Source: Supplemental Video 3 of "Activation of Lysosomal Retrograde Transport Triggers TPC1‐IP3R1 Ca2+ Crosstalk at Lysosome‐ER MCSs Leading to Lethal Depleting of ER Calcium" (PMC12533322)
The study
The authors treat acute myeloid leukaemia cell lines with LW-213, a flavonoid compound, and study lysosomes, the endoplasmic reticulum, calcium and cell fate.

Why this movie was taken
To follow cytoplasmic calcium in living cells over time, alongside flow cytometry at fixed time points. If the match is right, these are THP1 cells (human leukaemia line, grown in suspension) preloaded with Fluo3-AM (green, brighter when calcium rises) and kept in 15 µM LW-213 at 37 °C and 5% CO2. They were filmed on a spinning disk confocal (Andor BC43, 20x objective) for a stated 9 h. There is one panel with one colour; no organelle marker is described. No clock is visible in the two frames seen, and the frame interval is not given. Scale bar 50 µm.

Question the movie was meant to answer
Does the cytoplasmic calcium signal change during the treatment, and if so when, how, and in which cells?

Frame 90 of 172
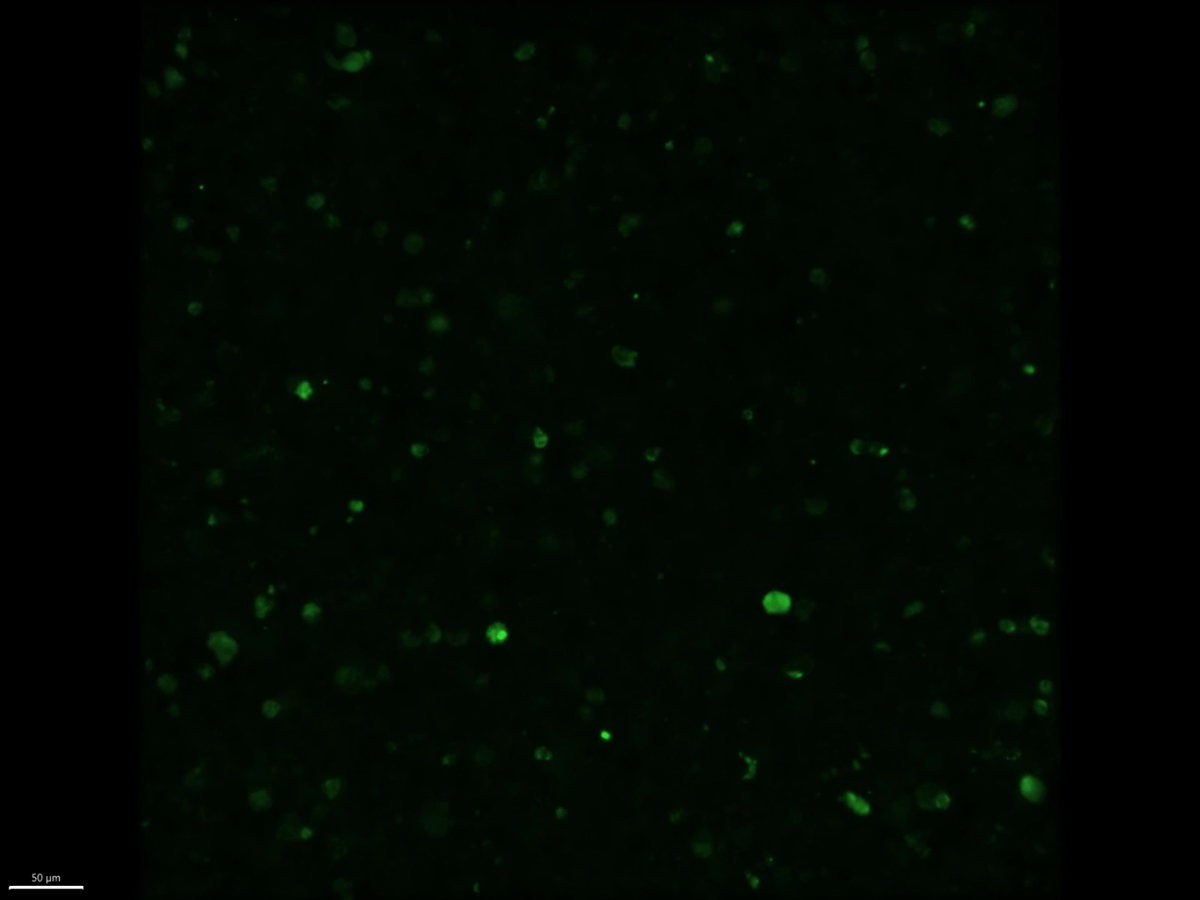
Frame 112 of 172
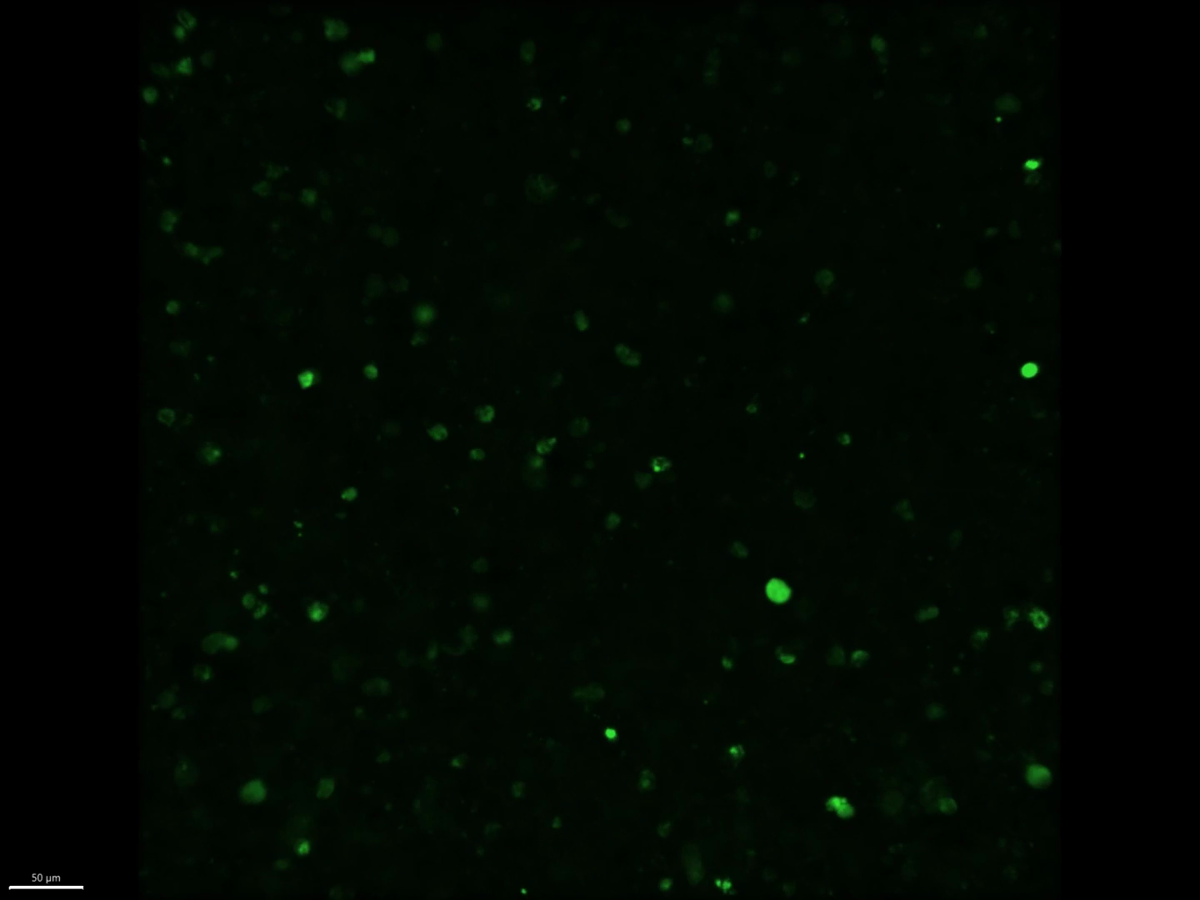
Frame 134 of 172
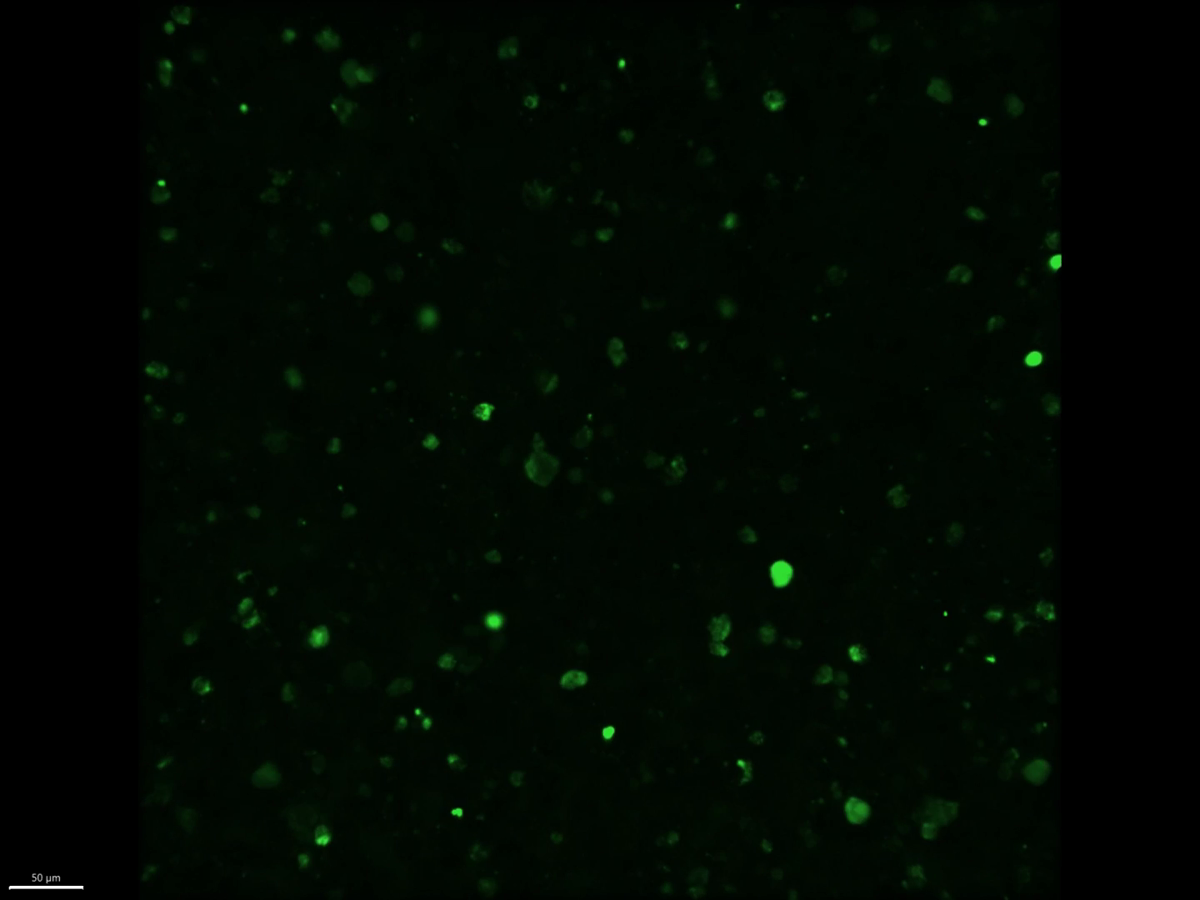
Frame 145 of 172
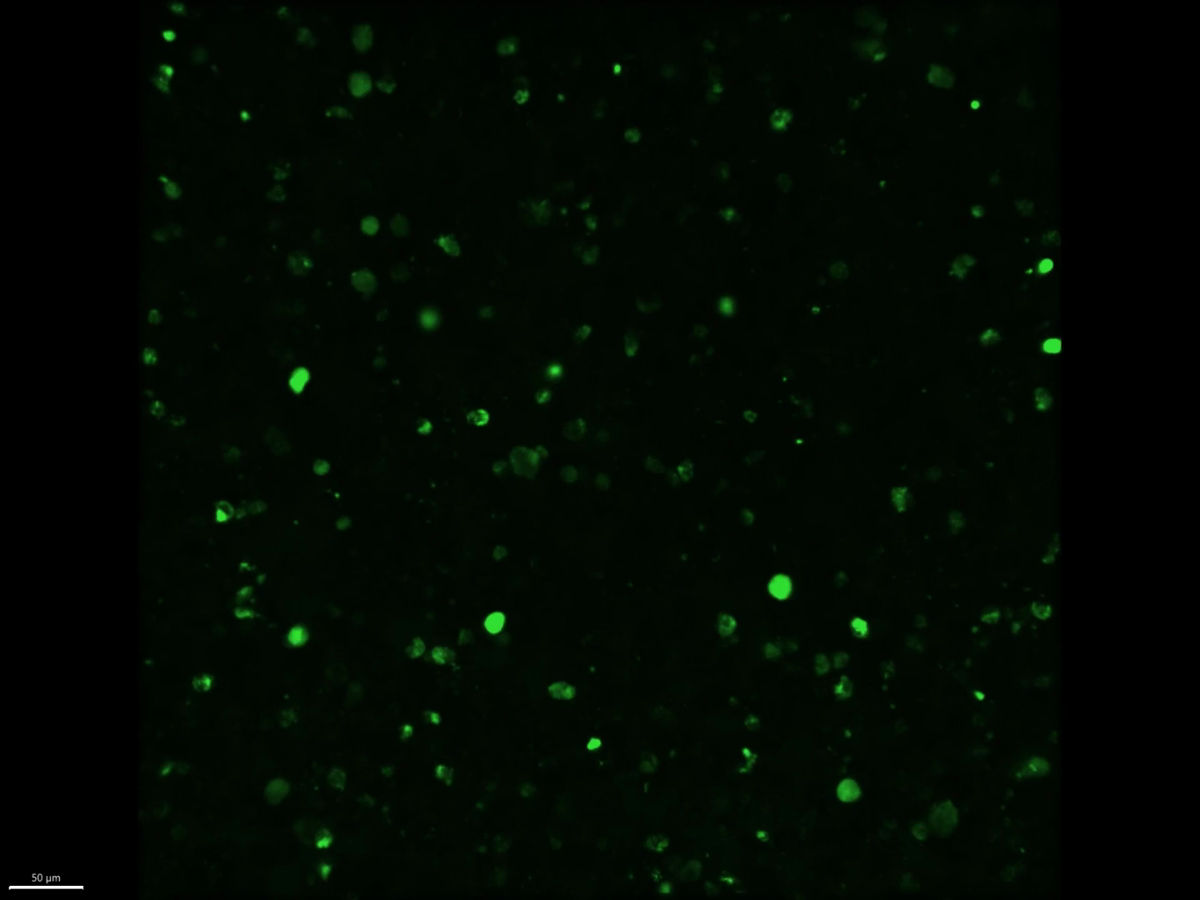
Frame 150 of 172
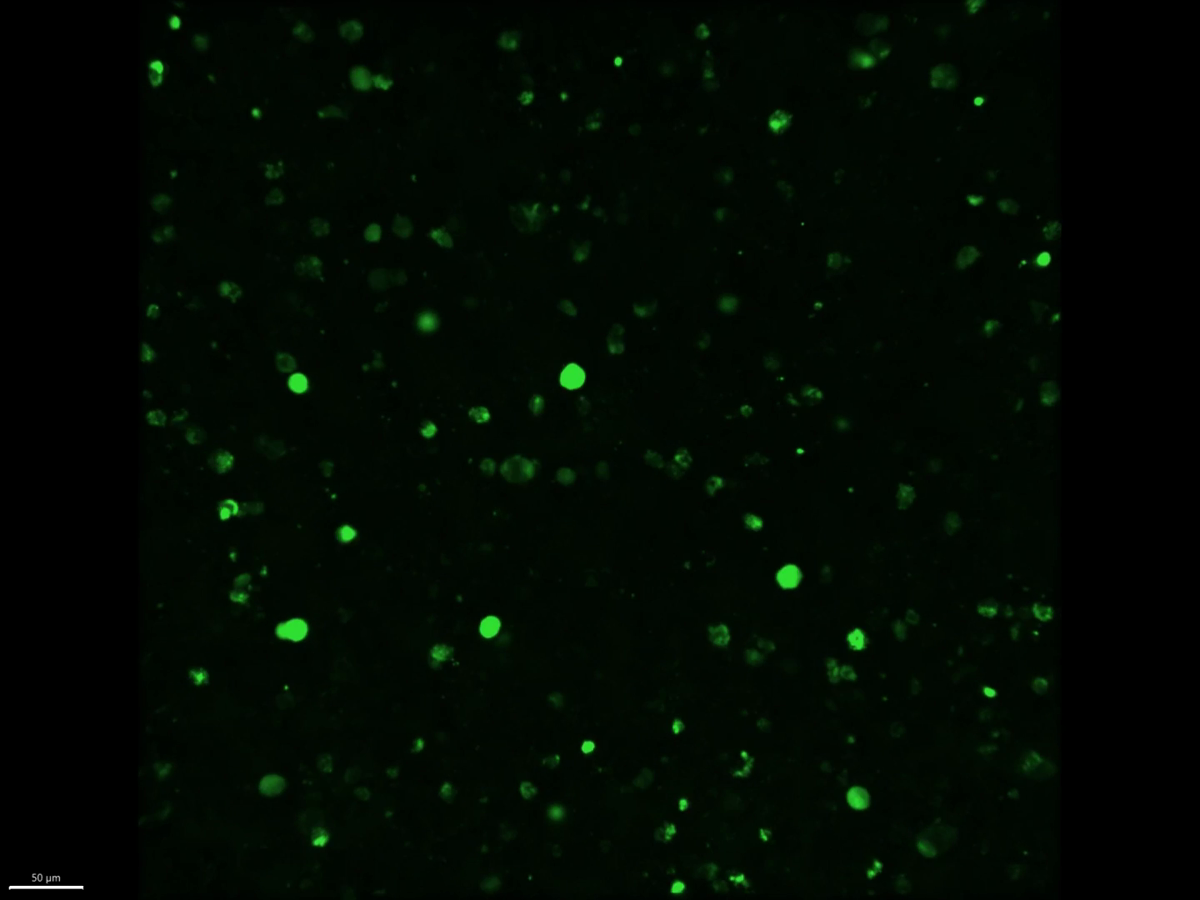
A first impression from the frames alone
A cell at constant defocus brightens slowly for hours, which separates a graded rise from focus drift. Seen: this soft-edged body holds almost the same place from about frame 79 to the end. It goes from barely visible through moderate (98-134) to strong (153-172), and never shows a single-step jump in the sampled frames. It stays blurred nearly throughout, whereas most other brightening cells also sharpen. Inference: refocusing should change edge sharpness along with brightness, so a slow Fluo3 increase is more likely here than drift into focus. The notes do not mention it. If real, at least one cell follows a graded path lasting hours, unlike the one-image switches, so leak-pump imbalance may be progressive in some cells and abrupt in others. Dye release from compartments into the cytosol could give the same course.

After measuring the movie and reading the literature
One blurred leukaemia cell brightens slowly for hours
One out-of-focus leukaemia cell in this calcium-dye movie grew steadily brighter with almost no sharpening of its outline, so focus explains little of its brightening, although it also made one short focus-like jump and at least one other soft cell behaves similarly.

A cell that settles toward the focal plane should brighten and sharpen together; a cell whose dye truly brightens need only brighten. The reader claimed one blurred body separates the two. For most of the movie it does, but less cleanly than described.

What went against it comes first. The body is not at constant defocus: it jumps and narrows between frames 90 and 92, then dims and widens between 105 and 107. Because of that bump it fails my automatic tests for a smooth, shape-preserving rise. It narrows slightly before frame 65, and from frame 153 its centre is clipped, so late refocusing cannot be excluded. Nothing here tests calcium against other causes of dye brightening.

What stands is this one body, frames 41 to 151. Its amplitude climbs from 15 to 166 grey levels with no net change in width. Outside the bump its whole profile is multiplied, with residuals below 2% in four of five windows and 2.9% in the fifth. From 107 to 151 it doubles every 21 images, without a step above 0.16 ln units; that is about 1.7 h if 109 distinct images span 9 h (inferred). If the bump is an axial shift, it calibrates focus: brightness moved as about the inverse cube of width, so focus alone would have had to halve the width. It did not. Background and 8 of 58 tracks stayed flat, so display gain is not responsible.

It is neither unique nor typical. Only 2 of 32 rising tracks pass all three tests for smooth, width-preserving rise: a second soft body, which speeds up after frame 153, and a structured cell that changes shape. One other body, checked by eye, switches on within one image. That is too few to say how cells divide between routes. In the other green movie, of undocumented condition, 1 of 5 bodies checked by eye brightens gradually and none is a verified soft body.

Rising cytosolic calcium is the leading reading because population Fluo3 measurements rise over the same hours. Dye release, continued ester cleavage or autofluorescence would look the same. Leak-pump imbalance is untested.

The paper reports the population rise, and I found no single-cell courses in the parts opened. The nearest paper opened shows a Fluo-3 rise increasing with time in AML cells under other polyphenols; gradual versus discrete rises were already asked of infected single cells. What is left is one body's focus-controlled course: useful as a check, modest as a finding.

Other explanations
Drift into focus as sole cause of 41-151: about 0.05; against it, constant width and profile scaling. As a minor contribution (early narrowing, after 153): not excluded. Bump at 92-105: axial shift about 0.7; smaller cell crossing above, or a calcium pulse with shrinkage, about 0.3 together (excess is a compact spot centred on the body). A field-wide focus change is not seen (sharpness ratio flat), but that ratio is a crude index. Several different cells passing during 41-151: about 0.05; position is continuous. Calcium-independent signal (dye leaving compartments, continued ester cleavage, autofluorescence of a dying cell or of the flavonoid): about 0.35; cannot be tested here, and I found no measurement of LW-213 fluorescence. Display gain or lamp change: below 0.03.

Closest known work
Nearest: PMC5077981 (opened, passages): AML KG-1a cells treated with curcumin + carnosic acid; Fluo-3 flow cytometry rises after 2 h and increases with time, attributed to ER release plus inhibited plasma-membrane extrusion. Same dye family, leukaemia type and slow rise; differs in drug and in being population histograms. PMC12533322 (opened, source): same drug and dye, population rise only. PMC6658527 (opened, passages): rotavirus; asks whether a population's monophasic calcium rise is gradual or discrete in single cells; finds discrete spikes, with low-amplitude monophasic single-cell rises in some strains. PMC11633230 (opened, passages): sustained Fluo-4 rise in single HeLa cells, oscillations in a subset. PMC3642294 (opened, passages): slow secondary rise in energy-deprived PC12 cells, averaged traces. PMC6468563 (opened, passages): peaks or plateau in malignant B cells. PMC6253890 (abstract opening only): slow sustained rise with gingerol. Left as new: a constant-width single-cell course for one body under this drug.

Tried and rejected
Uniqueness rejected: the soft body at about (713,311) scales with 1.2% residual and no width trend, though it accelerates after 153. Population claim rejected: of 32 rising tracks (58 tracks tested), 5 have profile residual under 3%, 14 have a width trend consistent with zero, 9 lack a step over 40% of the rise, and only 2 meet all three: (713,311) and a structured, shape-changing cell at (661,839). So width-preserving smooth rise is not shown as a general behaviour; 9 of 32 have a step over 60% of the rise, but crowding and debris inflate steps, so these are not counted as switches. Cells at (277,168), (709,80), (505,48) look gradual by eye but fail profile scaling at 7.0%, 14.1% and 8.3%. Stage jumps: SD 0.4 px, max 2 px. Gaussian amplitudes after 153 discounted (e.g. 579 at frame 154); the 3.65-fold late scale is an extrapolation under clipping.

